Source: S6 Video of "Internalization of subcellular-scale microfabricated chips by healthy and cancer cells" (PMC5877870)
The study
The authors make micron-scale silicon-based test chips ("tags"), intended as a step towards wireless sensors for single cells, add them to cultures of several cancer cell lines and normal skin fibroblasts, and film how cells and tags behave together. The tags carry two stacked aluminium spiral coils encased in silicon oxide, are about 1.5 µm thick and come in four lateral sizes, from 12 × 12 to 9 × 21 µm. They do not resonate or transmit, and no transfection reagent or special surface coating was used.

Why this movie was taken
It is the time-lapse for human breast cancer cells (MCF-7) cultured with tags, about one tag per five cells, in a glass-bottomed chamber at 37 °C and 5% CO2. The caption names tags of 9 × 15 µm and 12 × 12 µm; which tag in view is which size is not labelled. The single grey panel appears to be bright field, with no fluorescent marker. Frame interval, total duration and scale bar are not given.

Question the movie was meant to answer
What happens between the cells and the tags over time, and do any tags enter cells?

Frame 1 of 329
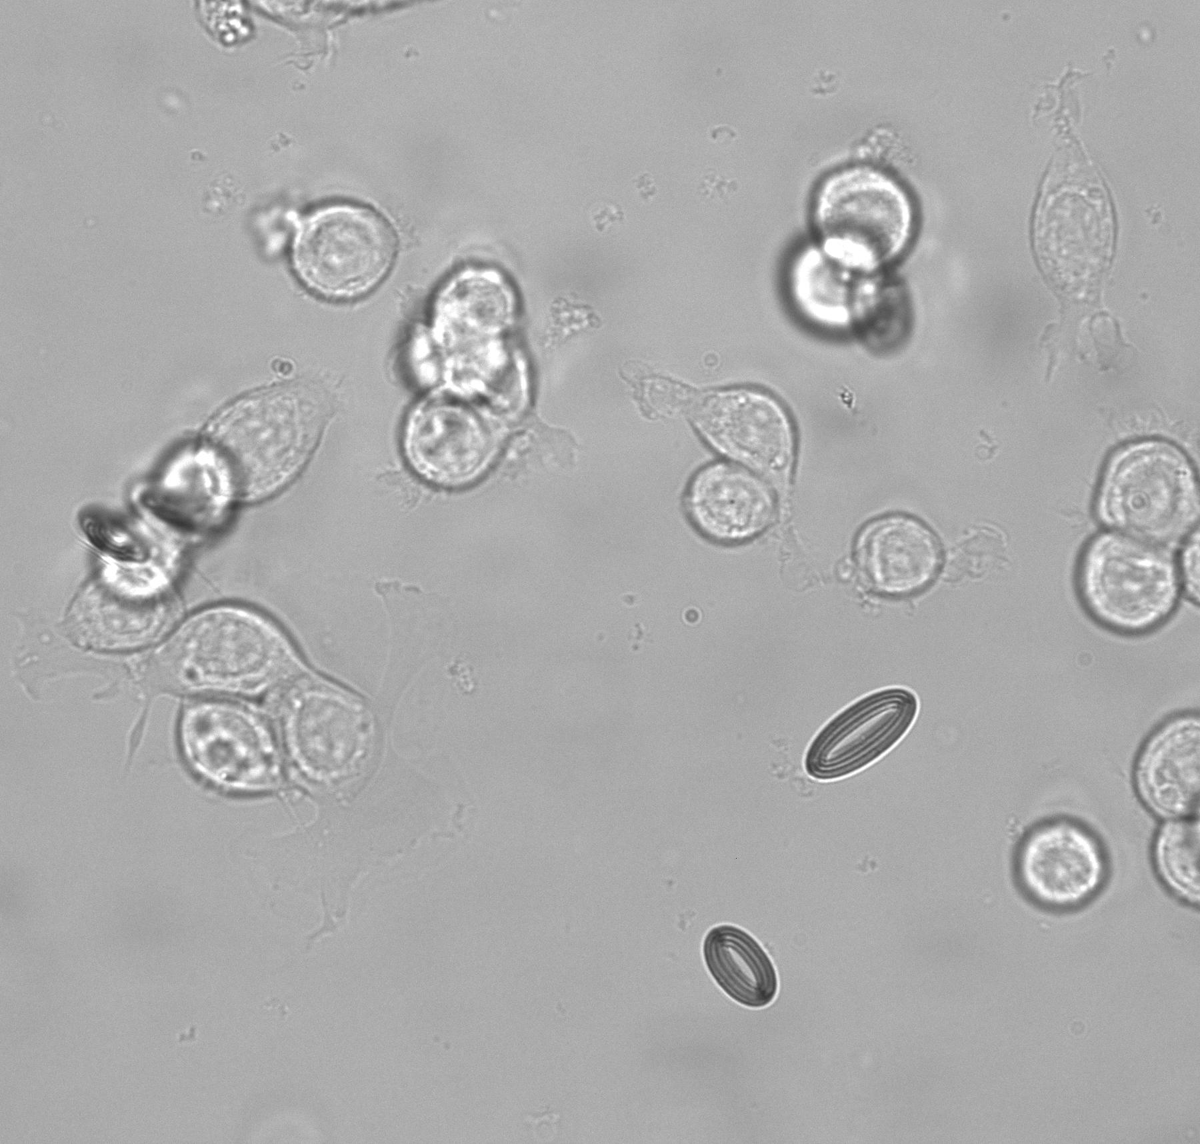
MCF-7 cells are epithelial breast cancer cells that normally spread on a surface with actin-driven lamellipodia, grip it through integrins and hold one another in islands through E-cadherin junctions. They are not professional phagocytes, and a tag 9-21 µm across approaches or exceeds the width of a rounded cell. Taking one in would probably need a phagocytosis-like process, with membrane and cortical actin advancing around the object until they seal. The experiment asks whether untreated cells do this unaided, or only touch, carry or ignore the tags.

At the start the culture is only partly spread. Many cells are round with bright, refractile edges, singly or in pairs and clumps, which suggests recent plating, though some could be weakly attached or entering mitosis. Others are elongated or extend thin, ruffled lamellae and fine retraction-fibre-like processes over the glass, so their motility machinery is active.

Two tags lie on open substrate with no cell body against them. They share a width, and their length-to-width ratios, about 2.3 and 1.7, fit the 9 × 21 and 9 × 15 µm designs, although the caption does not list the longer one. Another sits tilted against the clump at the left, beside a rounded cell overlain by a dark wedge that is probably a further tag, and a blurred tag hangs at the edge of the upper right pair. Bright field projects everything along the light path, so such overlap shows contact at most, not uptake.

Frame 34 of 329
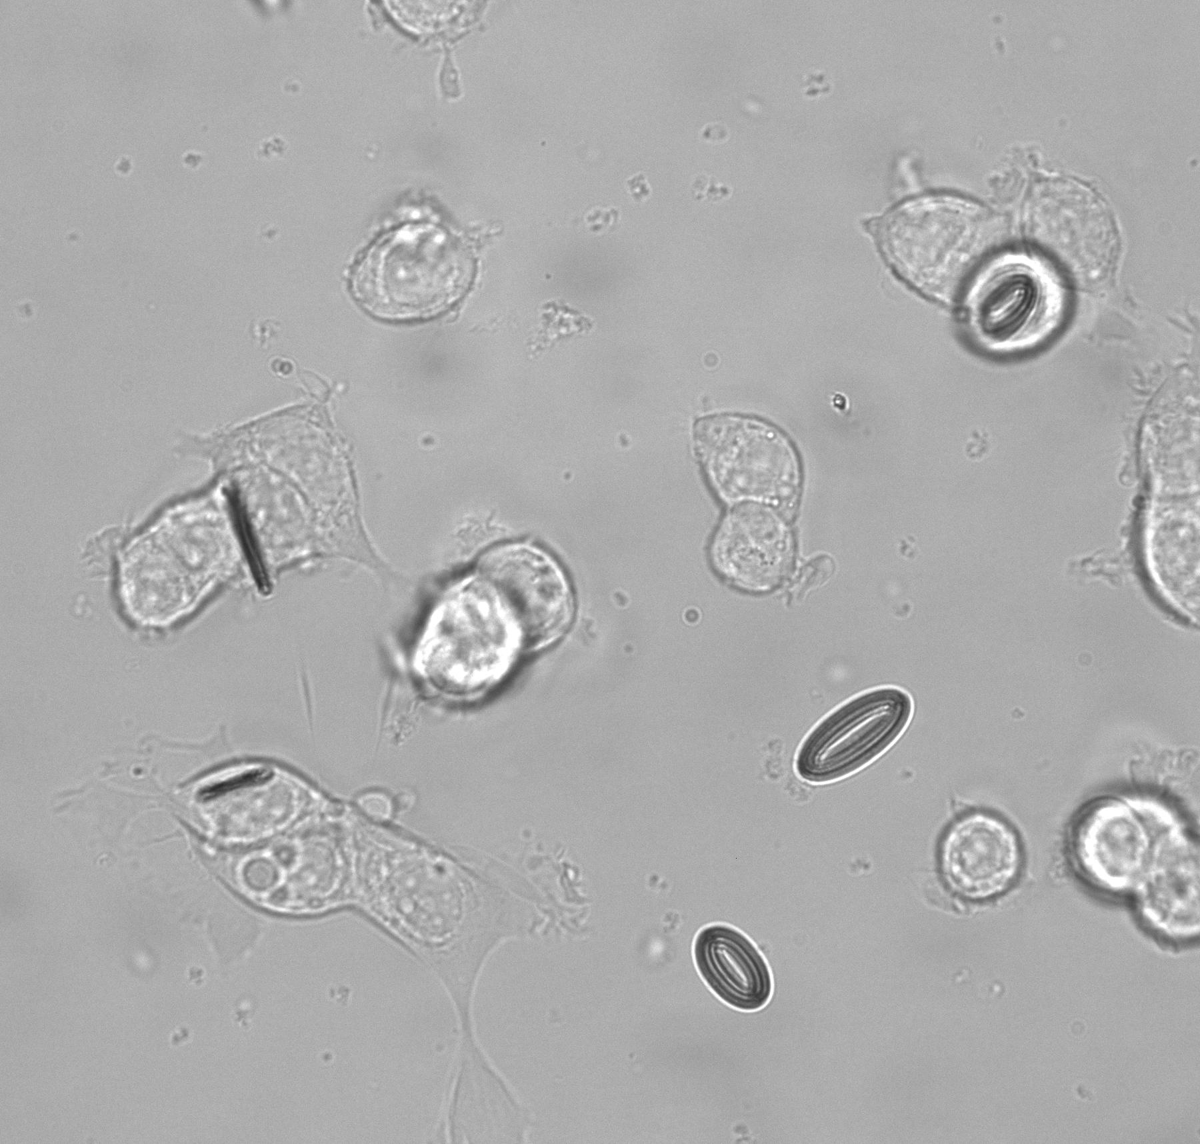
Cells are now handling the tags actively, and one tag has been passed from cell to cell and probably taken in. Of the two tags in the left clump, the rounder one first lay over a rounded upper cell, then crossed the contact to the lower island within about fifteen frames, stood edge-on against the upper border of an island cell and came to lie within its outline. The tether between the two clumps then thinned and parted, and the island cell kept the tag as it moved away. A smooth cell margin now runs outside the tag, as expected if actin-driven membrane closed over it, though a sealed compartment cannot be shown here.

The other tag, the former dark wedge, stands between the cells of the left group, two on each side, with its lower end projecting past them, so it is held rather than engulfed.

In the upper right pair the tag shifted from the edge of a rounded cell to lie over its middle, either inside or riding on top; a migrating spindle cell has joined them.

The two untouched tags barely moved and did not turn, so cell contact drives the repositioning.

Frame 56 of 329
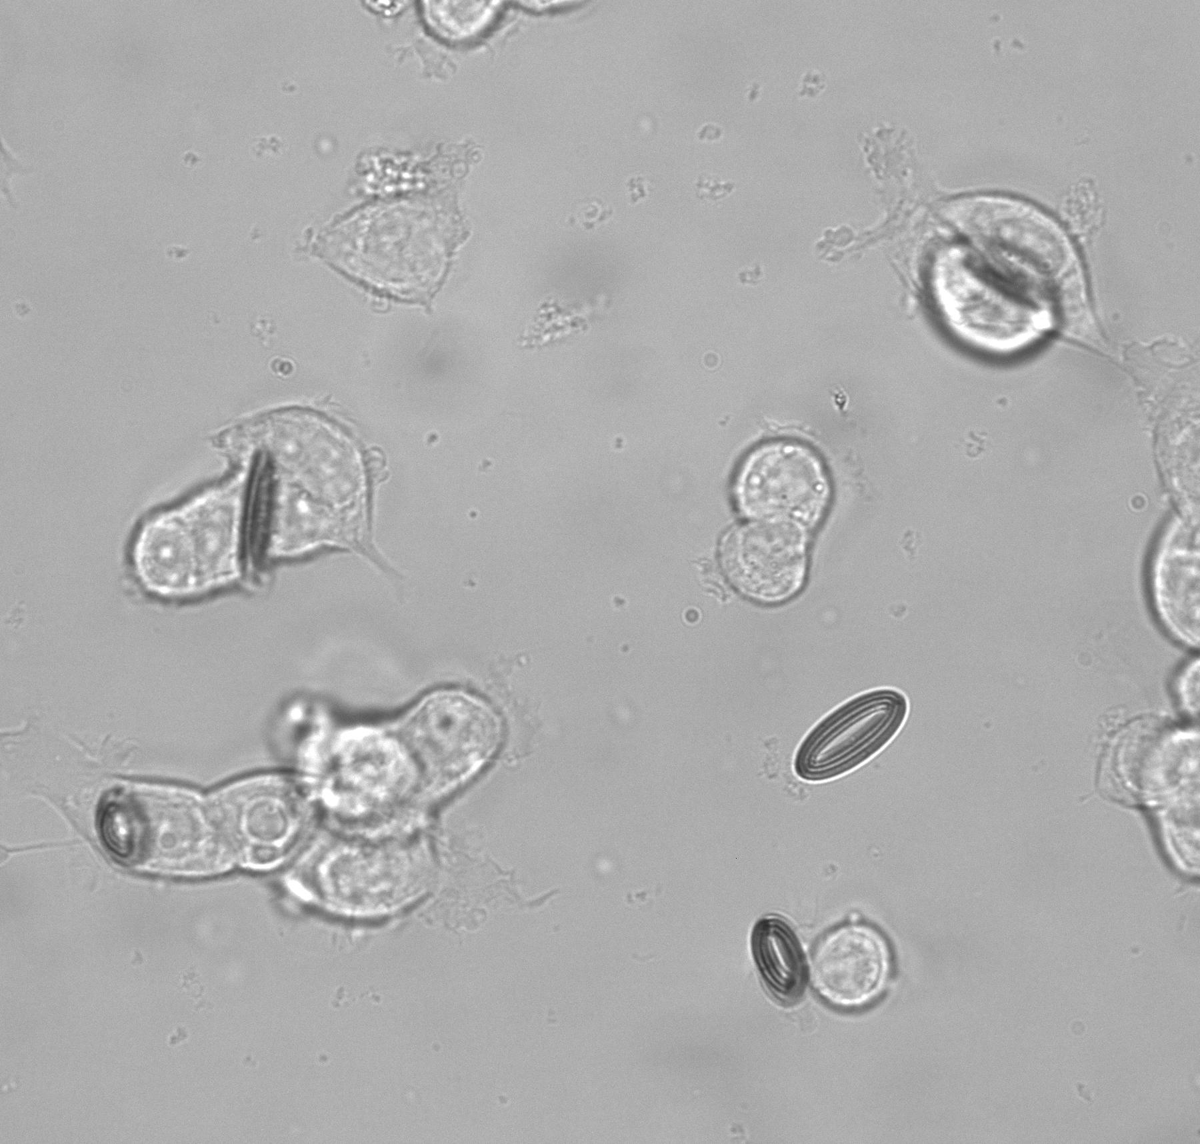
A motile cell has now captured one of the two free tags. The small round cell at the lower right crawled toward it and sent out a thin, ruffle-tipped process. Once the tip reached the tag's near end, the tag tilted off the glass within a frame, then moved roughly half its own length in about three frames, turned and came to rest against the cell's edge. That sequence suggests pulling: receptors on the protrusion probably bound protein adsorbed on the oxide, and actomyosin retraction reeled the tag in. This is contact, not uptake. The other free tag, untouched, stayed put.

In the lower island, the tag-bearing cell turned its tag from edge-on to partly face-on, then carried it to the cell's outer end as the island stretched into a chain. Rotating and travelling within the cell outline strengthens the case for uptake, though a tag on the upper surface is not excluded. A migrating clump with a blebbing member has since joined this island.

The wedged tag remains between cells. The upper right tag now lies along the border between a rounded and a spread cell, while the spindle cell has slid flat beneath them; this weakens the idea that the rounded cell had enclosed the tag.

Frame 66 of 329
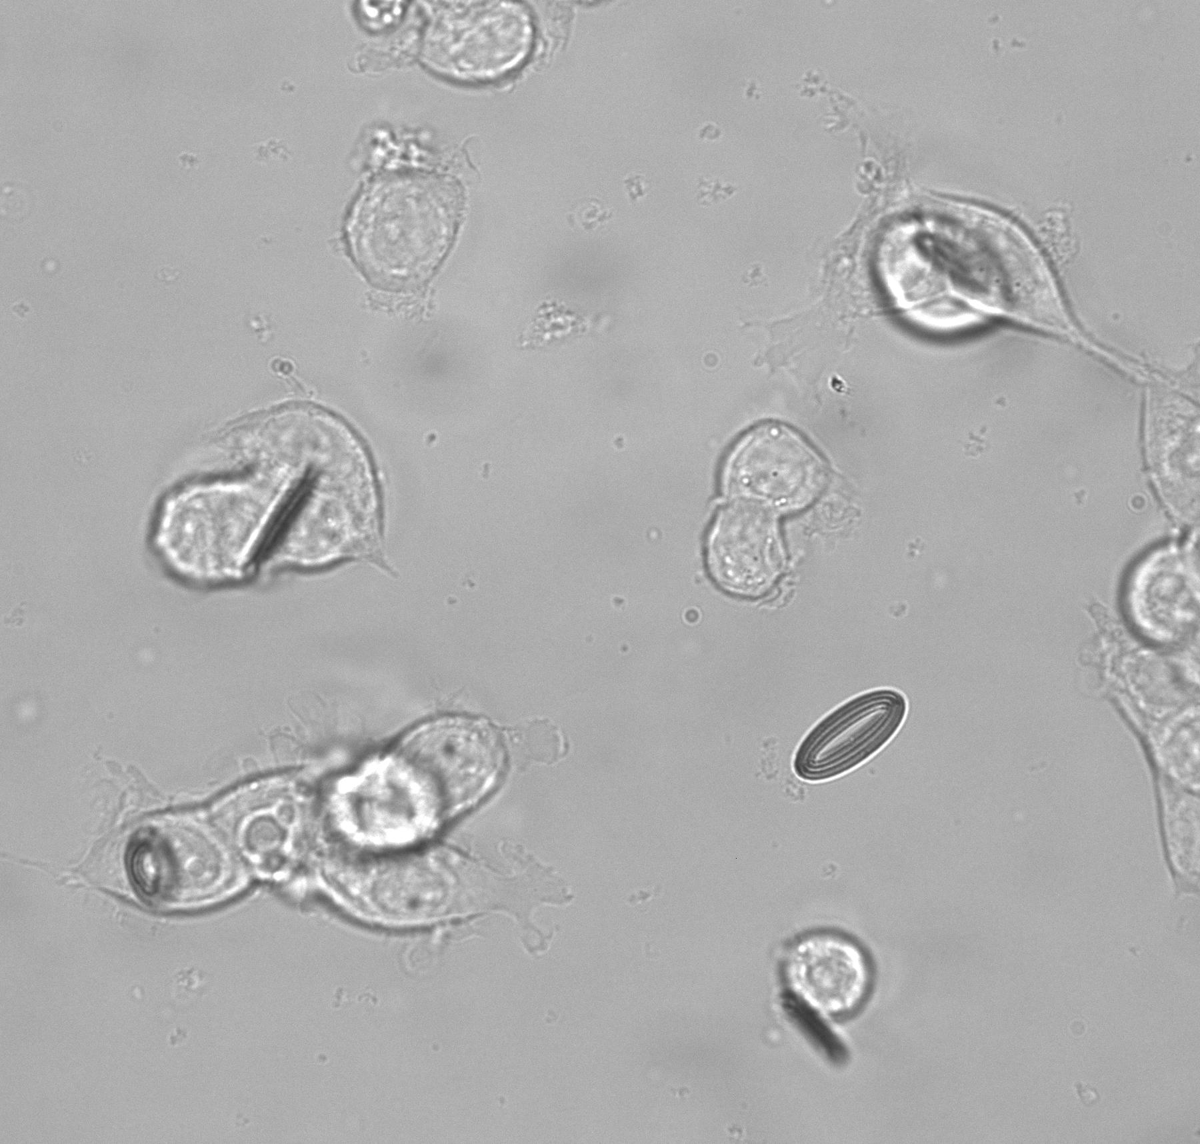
The small round cell is holding its captured tag by one end. The tag tipped onto its edge, then swung around the cell from its upper left side to beneath it while one end stayed at the membrane. The free tag never moved, so drift or flow is an unlikely cause. Cortical actin flow carrying the bound receptors, or rotation of this weakly spread cell, probably moves the tag. Nearly its whole length still sticks out, so this is adhesion without engulfment.

In the left group, the wedged tag has leaned over by some 30-40° until its upper end lies well inside the group's outline, while its lower end remains at the margin. It still follows the border between the two cells on one side and the two on the other, so it is probably sandwiched; the start of uptake, or cells spreading under or over it, cannot be excluded.

The lower island's tag keeps its place beside the nucleus as its cell draws back toward its neighbours, further supporting uptake, while cells at the opposite end push out broad lamellipodia. The upper right tag shifts with the rounded cell but still overlaps both partners, leaving its location unresolved.

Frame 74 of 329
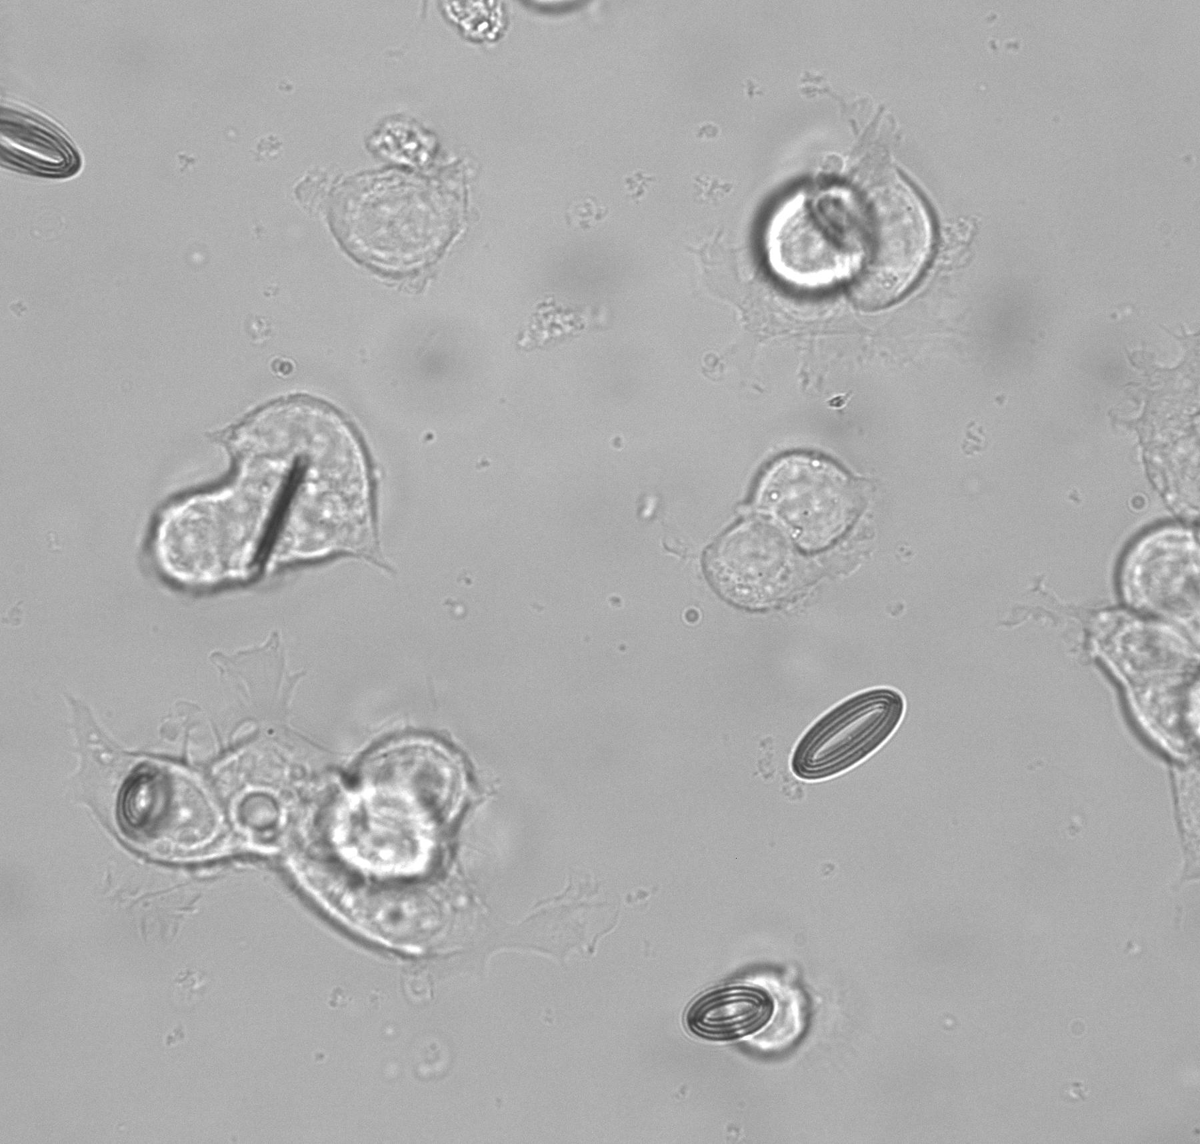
In the upper right group, the rounded cell's spread partner has lost its long tether to the cells at the right edge, and the group has recoiled. The thin, straight process was intact, then gone in the next frame, while the partner rounded up, blebbed briefly and jumped away from its former anchorage. That is what stored actomyosin tension would do once an adhesion or the tether failed. The former spindle cell, now flat beneath the other two, fans out lamellae on the far side. The tag travelled with the rounded cell but still overlaps the border with its partner, so it is firmly held, not proven internal.

The small round cell flipped its captured tag from nearly edge-on to almost face-on within about two frames. About half the tag now overlaps the cell and the rest projects freely, which a tag pivoting on a small contact would also show, so this remains adhesion.

In the lower island, the tag kept its place beside the nucleus while its cell shifted and redirected its protrusions, again favouring uptake. The left group's tag changed little.

Another tag entered abruptly at the upper left edge; its mover is out of view.

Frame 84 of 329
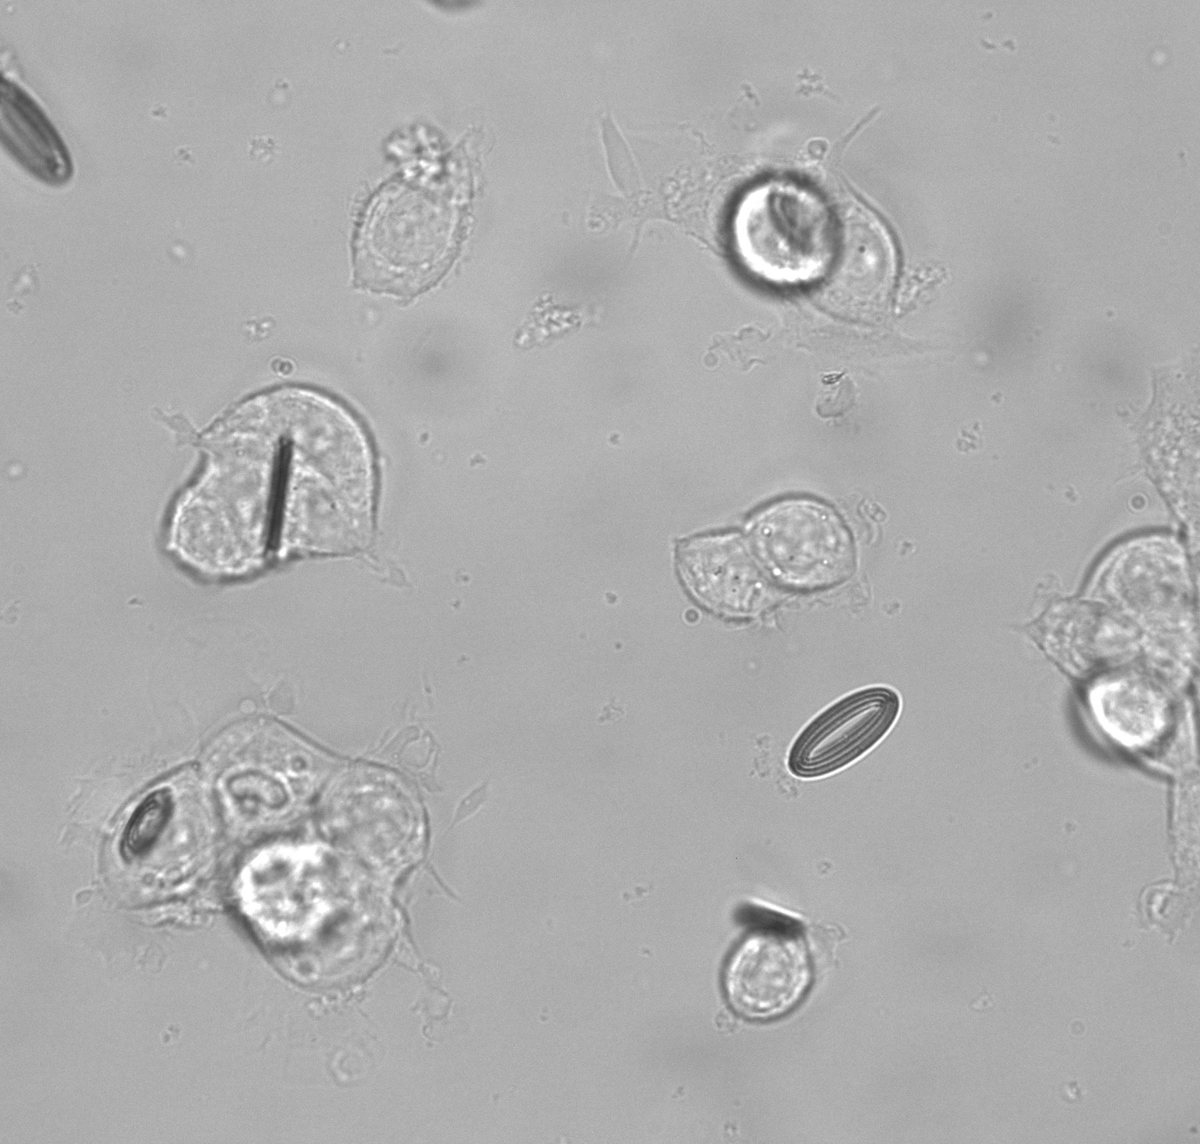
The small round cell is still only holding its tag. The tag slid off the cell until just one end touched, swung across the cell's upper side, then tipped edge-on and flattened against the surface, so the earlier overlap was probably a pivoting tag seen in projection. The cell now ruffles beside the tag, so its actin is active there, but no membrane visibly encloses it.

The upper right rounded cell moved over its flat neighbour and partly off its spread partner, taking its tag along. The tag now lies within that cell's outline, clear of the border, reviving the case that this cell carries it, inside or on top.

In the left group, the tag turned upright and still stands between the two cells on its left and those on its right, weakening the case for uptake.

The lower island compacted from chain to cluster, probably through cadherin-coupled actomyosin contraction, while its tag stayed within its cell, again consistent with uptake. At the upper left edge, the newly arrived tag swung steeper, so an unseen cell is turning it.

